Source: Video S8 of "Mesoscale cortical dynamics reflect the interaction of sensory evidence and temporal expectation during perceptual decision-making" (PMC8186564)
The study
The authors train head-fixed mice to lick when a noisy drifting grating speeds up, and image calcium signals across the dorsal cortex to study processing of visual evidence before a choice. Mice (Camk2a-tTA; tetO-GCaMP6s) express the calcium sensor GCaMP6s in excitatory cortical neurons.

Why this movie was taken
It compares two task versions in trained mice (6 mice). Left, "Stationary": mice had to keep the wheel still during the baseline stimulus. Right, "Running": mice ran to start a trial and were free to run during it. These are averaged maps, not raw video, aligned to brief fast samples of the baseline grating (at least 1.5 SD above mean speed), before any sustained speed change. Colour is mean z-scored, haemodynamics-corrected wide-field fluorescence: red positive, blue negative, white near zero (scale -0.05 to 0.05). Responses to samples near mean speed serve as the reference. Black lines are Allen atlas area borders, unlabelled. Scale bar 1 mm. Time from the fast sample is printed in ms (not on the first frame); playback 0.25x.

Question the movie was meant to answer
How does dorsal cortical activity change around a fast stimulus sample, where and when, and does this differ between the two task versions?

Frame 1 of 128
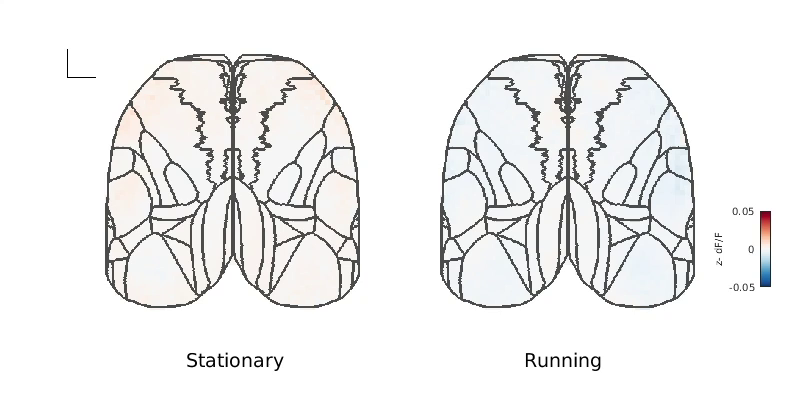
The system is the dorsal cortex of both hemispheres, where excitatory neurons carry GCaMP6s, so the signal pools the calcium that follows spiking and synaptic drive in thousands of cells. At the back lie the primary visual cortex and the smaller higher visual areas around it; retrosplenial cortex flanks the midline, somatosensory cortex lies laterally, and secondary and primary motor cortex occupy the front. Motion of the grating normally reaches visual cortex through retina and thalamus, and visual areas project onward to frontal motor areas that help prepare a lick. A fast sample is a brief pulse of evidence for a speed change, so the experiment asks how far that pulse travels, and whether it travels differently when mice must hold still or may run.

At present the cortex shows no organised response. Both maps sit close to the mean-speed reference: the stationary-task cortex is faintly positive, mostly in anterolateral motor and lateral somatosensory regions, while the running-task cortex is faintly negative laterally and in visual cortex. These offsets are small, diffuse and roughly bilateral, so they are probably residual fluctuations in arousal or movement that averaging did not remove. This frame probably precedes the sample, though no time is printed.

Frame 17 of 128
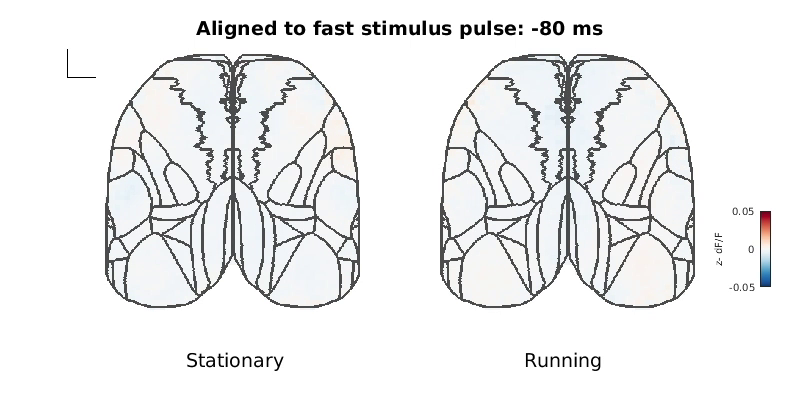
The cortex is still idling before the fast sample: by 80 ms before it, neither task version shows a response that holds its place or sign. Because the grating's speed fluctuates randomly, neurons should have no way to anticipate the sample, and these flat maps fit that.

What remains is weak background activity. In the running task, most of the dorsal cortex drifts together, slightly above the reference at -440 ms, below at -360 ms, above again by -280 ms and near zero at -160 ms. Such shared swings are probably leftover variation in arousal or locomotion, although averaging noise could also produce them. The stationary-task cortex drifts less, with lateral somatosensory cortex going from faintly positive to faintly negative.

The faint positivity in visual cortex of running mice now is no larger than these swings, so it is not yet a response. The timing confirms that the first frame preceded the sample, and its difference between tasks was not stable.

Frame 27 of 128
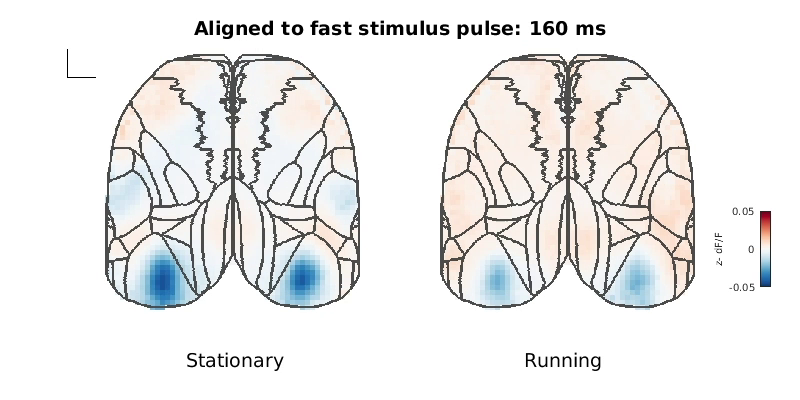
The fast sample has now reached cortex, and primary visual cortex (V1) responds with a focal drop in both hemispheres. The dip already stands out from the background at 80 ms, passes half its present depth by 120 ms and is deepest so far at 160 ms, a delay that fits retinal and thalamic transmission plus GCaMP6s kinetics. It is centred on central V1, probably the retinotopic site of the grating.

A negative value means less calcium than after mean-speed samples, not silent neurons. Companion maps from this study show slow samples raising the same V1 site by about as much, so V1 reports speed with an inverted sign. Many V1 neurons may prefer slower motion, or faster motion may recruit inhibition; these maps cannot tell which.

The dip in running mice is about half as deep (roughly 0.02 against 0.04). In other work V1 activity rises with running speed (PMC8967903), which could offset the dip, but that is a guess.

Around V1, retrosplenial and lateral higher visual areas turn faintly positive in both tasks, and running cortex's broad rise at 160 ms resembles its earlier swings, so neither is yet a clear response. Lateral somatosensory cortex in stationary mice is below reference, but that fall began before the sample.

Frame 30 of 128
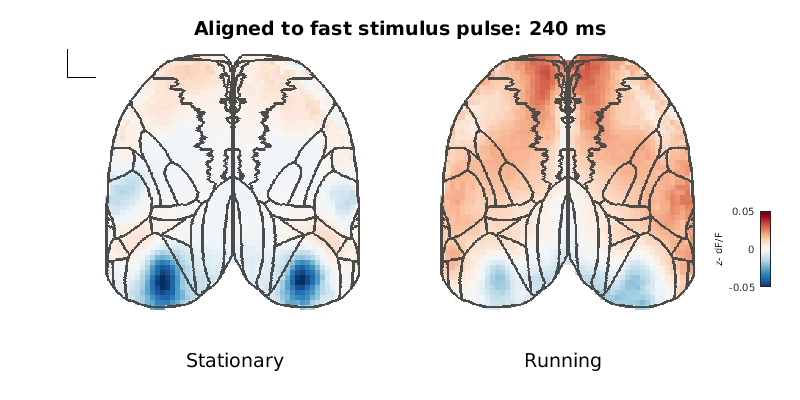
In running mice the fast sample is now followed by widespread activation. Between 160 and 240 ms, calcium rises fast and bilaterally across motor and somatosensory cortex, most in anteromedial secondary motor cortex, with a second focus in lateral somatosensory cortex (probably barrel field). This exceeds the earlier swings, so the broad rise at 160 ms, which I called ambiguous, was probably its start.

Visual evidence may be driving frontal neurons, but such breadth more likely reflects a change in gait, whisking or arousal triggered by the sample. In another visual task, widespread bilateral activity appeared 150-200 ms after the stimulus only when the mouse went on to move (PMC8324299). Without movement data I cannot separate these. V1 stays below reference, but its dip has already passed its deepest point, at 160 ms, and is slightly shallower by 240 ms.

In stationary mice the V1 dip instead deepens slightly, touching the bottom of the scale at its centre, and stays focal. Anterior motor cortex rises only faintly and lateral somatosensory cortex remains slightly negative. Frontal recruitment is thus weak or still developing. Posterior retrosplenial cortex turns faintly negative in both tasks, and the faint retrosplenial rise has vanished in stationary mice, which weakens any idea of spread from V1 there.

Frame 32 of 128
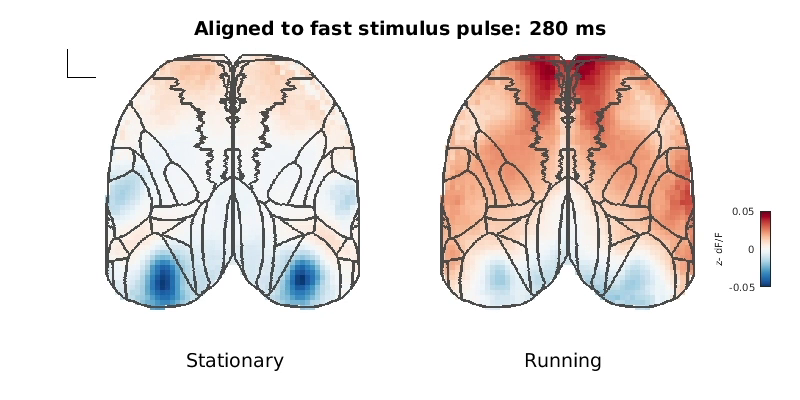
In running mice, frontal recruitment is now becoming more selective: anteromedial secondary motor cortex (M2) climbs steeply in both hemispheres and reaches the top of the scale, so its true peak may be hidden. Medial primary motor and limb or trunk somatosensory cortex rise only modestly over the same 40 ms, the lateral somatosensory focus gains little, and anterolateral motor cortex lags behind medial M2. A uniform arousal surge would not favour M2 this way, so a frontal signal probably rides on the broader activation. It could be visual evidence nudging lick preparation, or a command to adjust running.

Stationary mice now show a small bilateral rise in anterior motor cortex, M2 included, firmer than at 240 ms. The sample thus seems to reach frontal cortex in both tasks, far more weakly when mice hold still.

The two visual responses differ in timing. In stationary mice V1 has just stopped deepening and holds near its lowest level, whereas in running mice the dip has been shrinking since 160 ms and has lost about a quarter of its depth. Frontal activity is therefore growing as the visual response levels off or fades. Slow GCaMP6s decay could prolong both dips.

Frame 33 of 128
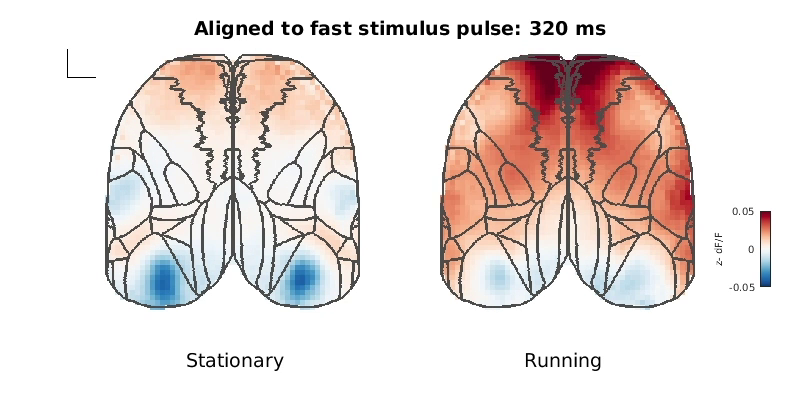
Frontal cortex is still gaining activity while the visual response fades. In running mice, anteromedial M2 now saturates the scale over a larger bilateral area, and the strong signal reaches farther back along M2. Limb and trunk somatosensory cortex and the lateral somatosensory focus also rise, and retrosplenial cortex turns faintly positive along its anterior part while its posterior end stays negative. Anterolateral primary motor cortex still lags, so the M2 bias persists within a broad activation, probably one tied to locomotion or arousal.

In stationary mice, anterior motor cortex, mainly M2, strengthens in both hemispheres while most of the parietal and retrosplenial cortex stays near reference. This supports a real, though much smaller, frontal response when mice hold still.

The V1 dip starts to recover in stationary mice, losing about a seventh of its depth in this step, and goes on shrinking in running mice. M2 activity thus outlasts the peak visual signal in both tasks, as expected if frontal circuits hold or integrate evidence, but delayed movement signals or slow GCaMP6s kinetics could contribute.

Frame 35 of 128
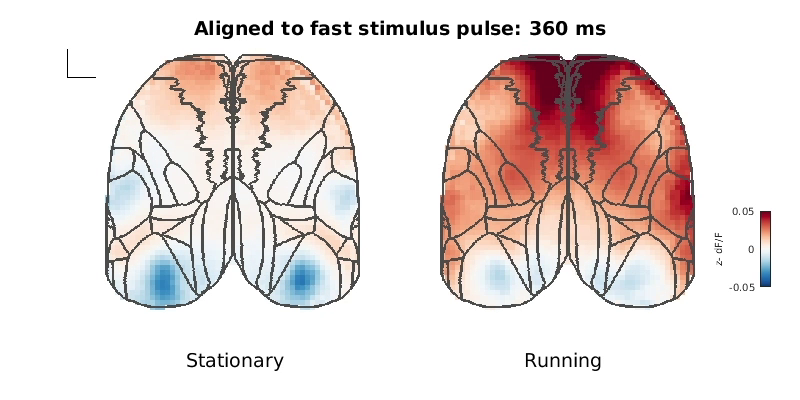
In running mice, M2 keeps gaining activity at 360 ms, as the saturated zone extends farther back along the medial frontal cortex in both hemispheres. Posterior M2, still on scale, rises too, so its neurons are being recruited more strongly rather than only hidden by saturation in front. Limb and trunk somatosensory cortex climbs only modestly. The lateral somatosensory focus intensifies mainly in one hemisphere, so part of the response is lopsided, which a uniform arousal signal would not explain; one-sided whisker or face input is a possible cause.

In stationary mice, M2 rises only slightly, and lateral somatosensory cortex stays below reference. That opposite sign between tasks is compatible with a movement-linked component in running mice, with body and whisker activity perhaps restrained when mice hold still. The stationary fall began before the sample, however, so not all of it is a response.

The V1 dip loses roughly a seventh of its remaining depth in both tasks, a larger absolute change in stationary mice only because their dip is deeper. M2 thus continues to build while the visual signal declines, consistent with a lasting trace of the sample, though GCaMP6s kinetics still blur the timing.

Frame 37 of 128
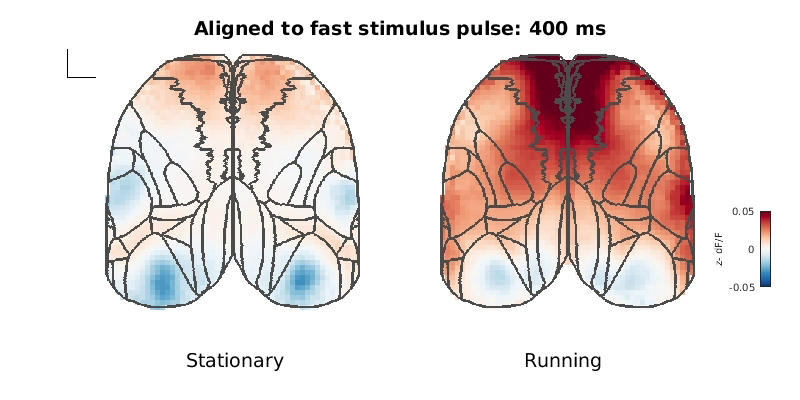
Activity is now concentrating in M2 while the rest of the cortex slows its rise. In running mice, the saturated M2 zone reaches farther back along the midline in both hemispheres, but limb, trunk and lateral somatosensory cortex hold nearly steady and anterolateral primary motor cortex stays the weaker part of frontal cortex. A shared arousal or locomotion signal should have lifted these areas together, so the continuing rise may reflect M2's own circuits sustaining or accumulating the sample's effect, or preparing a lick or gait change. Slow GCaMP6s kinetics could stretch it.

In stationary mice, the frontal response has levelled off: M2 holds at about 0.02, less than half the running level. Anterolateral motor cortex eases only slightly and remains well above its level before the sample, so it still belongs to the response, as its weaker part. Lateral somatosensory cortex falls slightly further below reference.

The V1 dip keeps shrinking in stationary mice and is almost unchanged in running mice, so M2 is outlasting the declining visual signal most clearly when mice hold still.

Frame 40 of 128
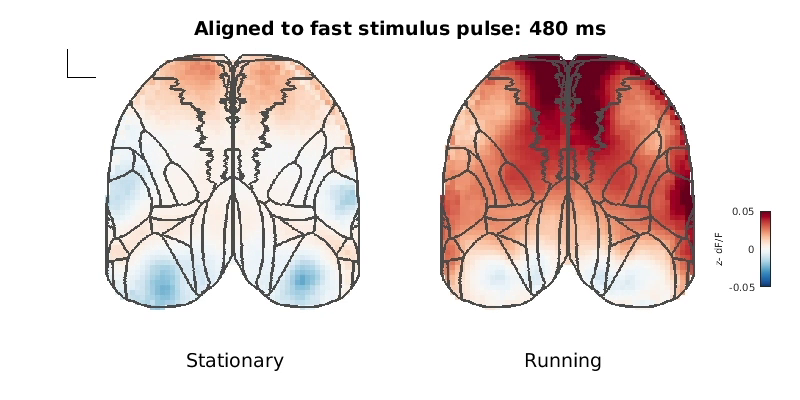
In running mice, M2 has stopped growing and now fluctuates with the rest of the cortex. Its saturated zone, largest at 400 ms, retreats forward by 440 ms and only partly refills by 480 ms, but posterior M2, which stays on scale, ends no lower than at 400 ms. M2 is therefore near a plateau rather than clearly in decline.

The last 40 ms lift nearly every area at once: posterior M2, limb and trunk somatosensory cortex, anterolateral motor cortex, retrosplenial cortex, V1 and above all the one-sided lateral somatosensory focus. Such a step is not specific to somatosensory cortex, so it does not suggest sensory feedback following a frontal signal. It fits a brief swing in arousal or locomotion, or averaging noise, added to a sustained M2 response. My last note therefore read too much into M2 rising alone.

In stationary mice, M2 stays mildly above reference, V1 continues its recovery and lateral somatosensory cortex remains below reference. The small M2 response thus still outlasts the peak visual signal. The V1 dip fades in running mice too, mainly within the shared step, so part of that recovery may belong to the broad activation.

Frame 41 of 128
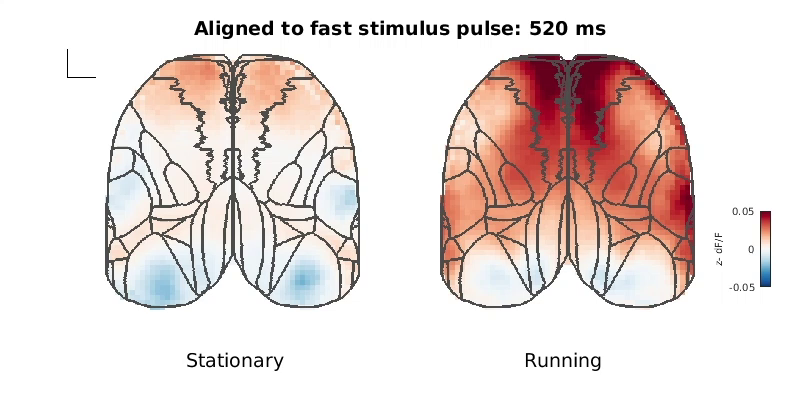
In running mice the whole activated network is now ebbing together. Between 480 and 520 ms the saturated zone in M2 retreats forward and toward the midline in both hemispheres, while limb and trunk somatosensory cortex and the one-sided lateral somatosensory focus also weaken. This reverses the shared step just before it, and a rise and fall of that breadth within 80 ms supports a common swing in arousal or locomotion, or averaging noise, added to the M2 response. M2 remains the most active region, so its bias survives the decline. The underlying spiking probably changes faster than these maps show, since GCaMP6s decays slowly.

V1 in running mice stops recovering and stays faintly below reference, as if part of its apparent recovery came from the broad activation now fading.

In stationary mice, anterior M2 barely changes while the V1 dip shrinks slightly. The small frontal response therefore persists without the decline seen in running mice.

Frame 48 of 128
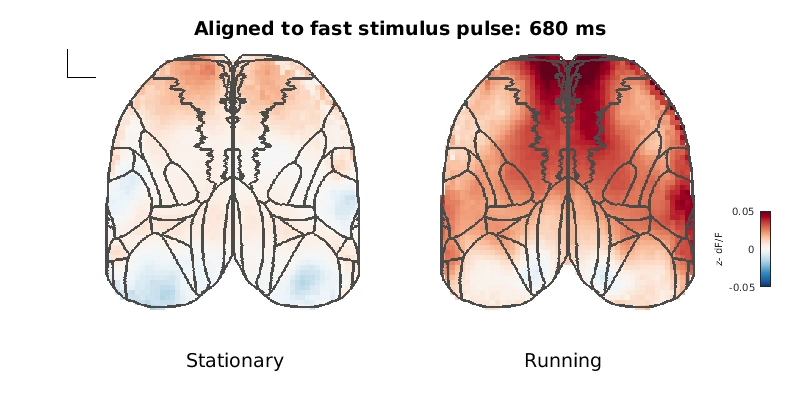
In running mice V1 has finished recovering from the sample, while M2 still carries a strong, slowly declining response. V1 stays faintly below reference until about 600 ms, then turns faintly positive in both hemispheres by 640-680 ms, leaving only a weak negative strip in the medial visual or adjoining retrosplenial cortex. Because V1 rises while the broad activation holds or falls, my last suggestion that its recovery merely rode on that activation now looks too strong; local recovery, perhaps with a slight locomotor or arousal gain, fits better.

The saturated M2 zone and the one-sided lateral somatosensory focus rebound briefly near 600 ms, then both shrink by 680 ms. This shared wobble suggests a common behavioural-state component on top of a longer-lasting M2 signal.

In stationary mice the V1 dip and the lateral somatosensory negativity shrink further, whereas anterior M2 fades only slightly. M2 outlasts V1's strongest response in both tasks, consistent with a lingering frontal trace of evidence, though GCaMP6s decay and movement may contribute.

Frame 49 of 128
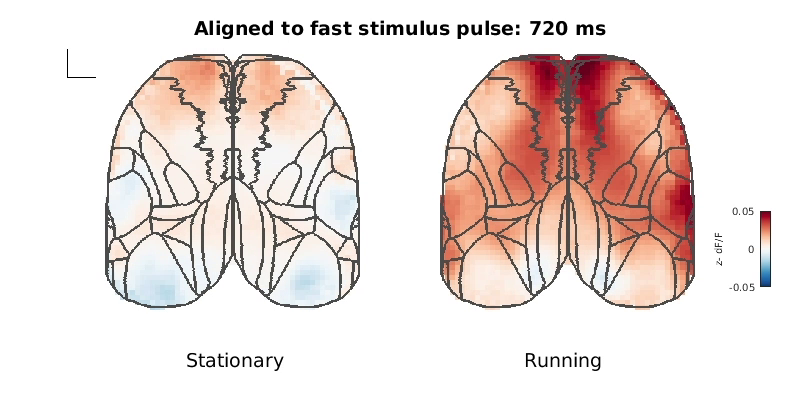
In running mice, M2 loses activity faster than the rest of the activated network. Over 40 ms its strongest zone shrinks forward in both hemispheres, while limb and trunk somatosensory cortex changes little and the one-sided lateral somatosensory focus holds. A falling arousal or locomotor signal alone should have lowered these areas together, so M2's own drive is probably waning as the effect of the sample fades. The separation tempers my last emphasis on a shared wobble, but a 40 ms step could still be a fluctuation.

M2 falls more in the hemisphere opposite the strong lateral somatosensory focus, leaving both areas more active on the same side. Linked whisker, face or postural signals could explain this, though the maps cannot test it.

V1 in running mice stays faintly positive, supporting its recovery. Stationary mice barely change: the weak anterior M2 response and the residual V1 dip both persist, so V1 has not fully recovered there.

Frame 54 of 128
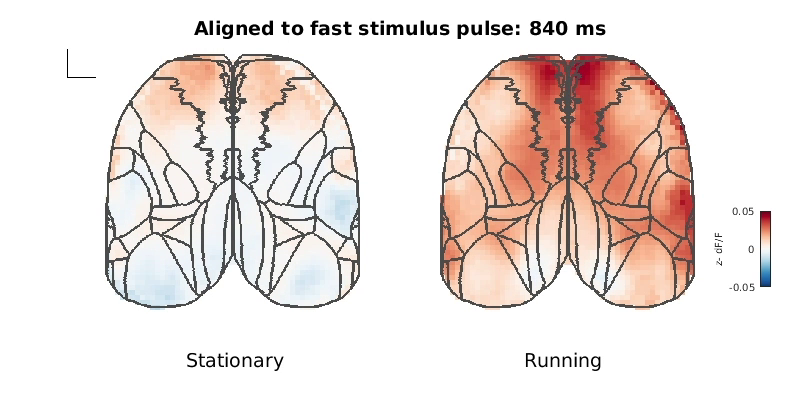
In running mice the activated network is beginning to decline as a whole. M2 eases by 760 ms, steadies or rebounds slightly at 800 ms, then loses about a tenth of its activity by 840 ms. Limb and trunk somatosensory cortex lose a similar fraction and the one-sided lateral somatosensory focus somewhat more. A shared behavioural-state signal, probably locomotion or arousal, thus rides on the slower M2 decay. M2 is still the most active region, though no longer at the top of the scale, and it stays stronger on the side of the lateral focus, so that pairing persists.

V1 in running mice roughly doubles its faint positivity while these areas fall, which favours a local visual change over a passive lift from the broad activation.

In stationary mice, anterior M2 holds most of its weak response, while retrosplenial cortex slips faintly below reference and the V1 dip becomes shallower and more diffuse. M2 therefore does not simply follow the rest of cortex, consistent with a lingering frontal trace, but at nearly 1 s slow background drift is a growing alternative.

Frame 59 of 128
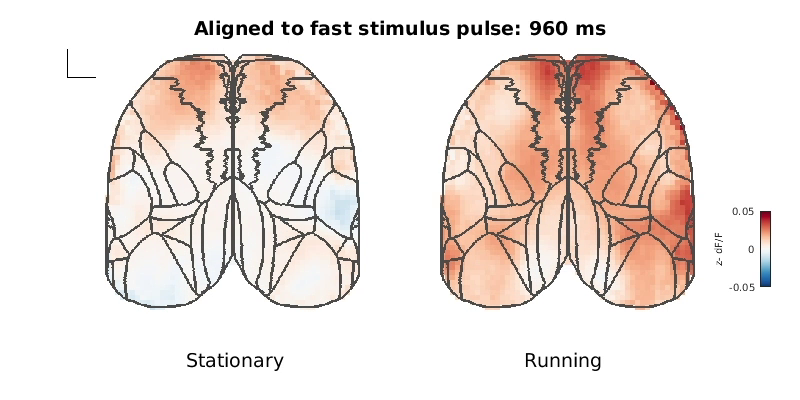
In running mice, the whole activated network keeps losing activity in step. Between 840 and 960 ms, M2 and limb and trunk somatosensory cortex each give up about a fifth of their signal, as a common behavioural-state signal or shared GCaMP6s decay would produce, and M2 remains the strongest region. The one-sided lateral somatosensory focus instead strengthens at 880 ms before weakening, so it briefly separates from M2; whisker or face activity could drive it independently. V1 becomes more positive while all these areas decline, so a simple shared decay cannot explain it. Local rebound or a lasting locomotor gain on visual responses is possible.

In stationary mice, V1 has almost recovered: one hemisphere is at or just above reference, the other keeps a faint posterior dip. Frontal activity does not decay but strengthens slightly, M2 and anterolateral motor cortex together, far above the tiny positivity seen before the sample. In companion maps from this study, slow samples leave frontal cortex slightly below reference at this time, and naive mice lack a lasting frontal response to speed. A trained, sample-dependent trace is therefore plausible, although slow drift could add to it. Lateral somatosensory cortex stays below reference in one hemisphere only.

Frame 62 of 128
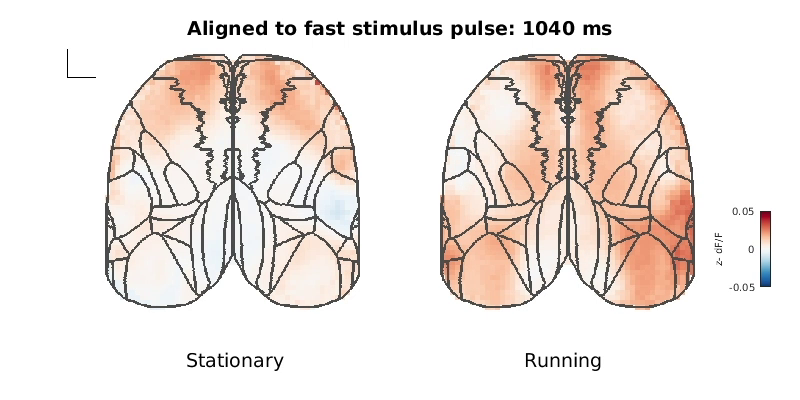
In running mice the broad activation is collapsing while visual cortex stays active, so the sample's effect no longer centres so strongly on M2. Anteromedial M2 eases by 1000 ms, then loses about a quarter of its signal in both hemispheres by 1040 ms, as anterolateral motor cortex falls almost to reference in one hemisphere and limb and trunk somatosensory cortex weakens. The one-sided lateral somatosensory focus drops by about the same fraction in the same step, so a common behavioural-state signal is probably switching off across these areas.

V1 and nearby higher visual areas hold their positivity and now approach M2's level. This supports a separate late visual signal, perhaps locomotor gain, a rebound, or a response to later grating fluctuations.

In stationary mice, anterior motor cortex keeps its weak activity, anterolateral areas included, which now matches or exceeds the same lateral areas in running mice. The running-task advantage was thus transient. The residual V1 dip has almost gone, so the frontal response has outlived the visual one. That fits retained evidence, but frontal activity is neither decaying nor confined to M2, so slow drift remains a possible contributor.

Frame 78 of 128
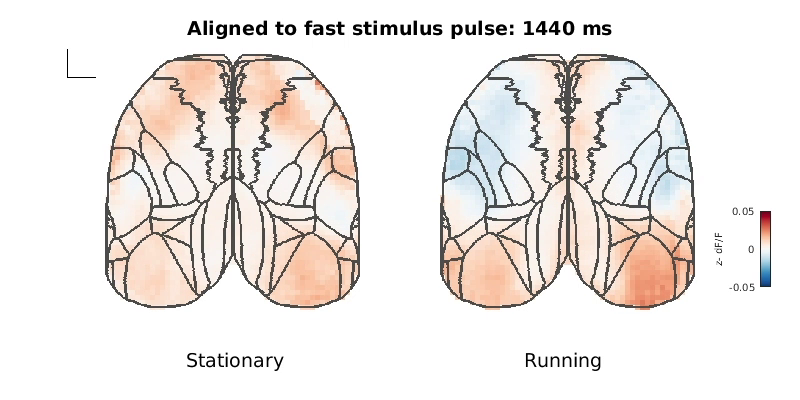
In running mice the frontal response has ended: M2 fades to a faint medial trace, mostly by 1240 ms, while anterolateral motor and anterior lateral somatosensory cortex fall below reference. This undershoot starts in one hemisphere by 1120 ms and is clear in the other by 1400 ms. These lateral regions include orofacial and forelimb representations, so mice may be moving whiskers, jaw or paws less, though slow drift could also produce it. The one-sided lateral somatosensory focus disappears as well, with part of that area turning negative, so it was not a lasting input.

V1 instead stays positive throughout. In stationary mice V1 also becomes positive on both sides, already weakly by 1120 ms and clearly by 1440 ms. My locomotor-gain explanation for late V1 activity therefore weakens. In companion maps V1 lies near reference at this time after slow samples, so a trend common to all trials does not explain it either; rebound or release from adaptation after the dip fits better.

Stationary frontal cortex loses about a third of its activity, in M2 and patchily in anterolateral motor cortex, yet still exceeds that of running mice. A slowly decaying trace and background drift are both possible.

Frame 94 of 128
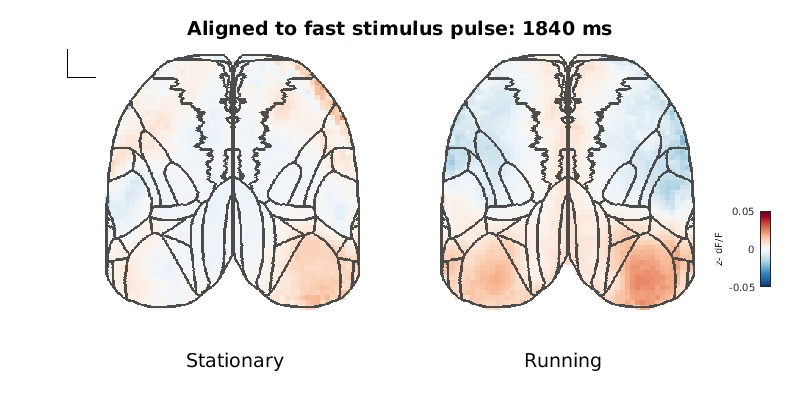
Late activity now separates the two tasks mainly in visual cortex. In running mice, V1 stays clearly positive throughout and by 1840 ms is centred on central V1 in both hemispheres, near the site of the early dip. That placement points to visual circuits at the grating's representation, through rebound, locomotor gain or later grating fluctuations, rather than a cortex-wide drift.

In stationary mice, V1 positivity lasts in only one hemisphere, while the other slips to or just below reference by about 1720 ms. A rebound shared by both tasks therefore fits less well, and locomotor gain becomes plausible again.

Stationary frontal cortex decays gradually: M2 has lost most of its activity by about 1600 ms, anterolateral motor cortex follows, and only patchy remnants are left by 1720 ms, when most of the cortex also dips slightly together. The frontal trace of the sample, if it was one, has thus run out, with a background swing on top.

In running mice, lateral motor and somatosensory cortex deepen below reference on both sides, waver, then partly recover, while medial M2 keeps its faint trace. Reduced movement could explain that, but anterolateral motor cortex wanders even further below reference this late in the companion slow-sample maps, so slow drift is at least as likely.

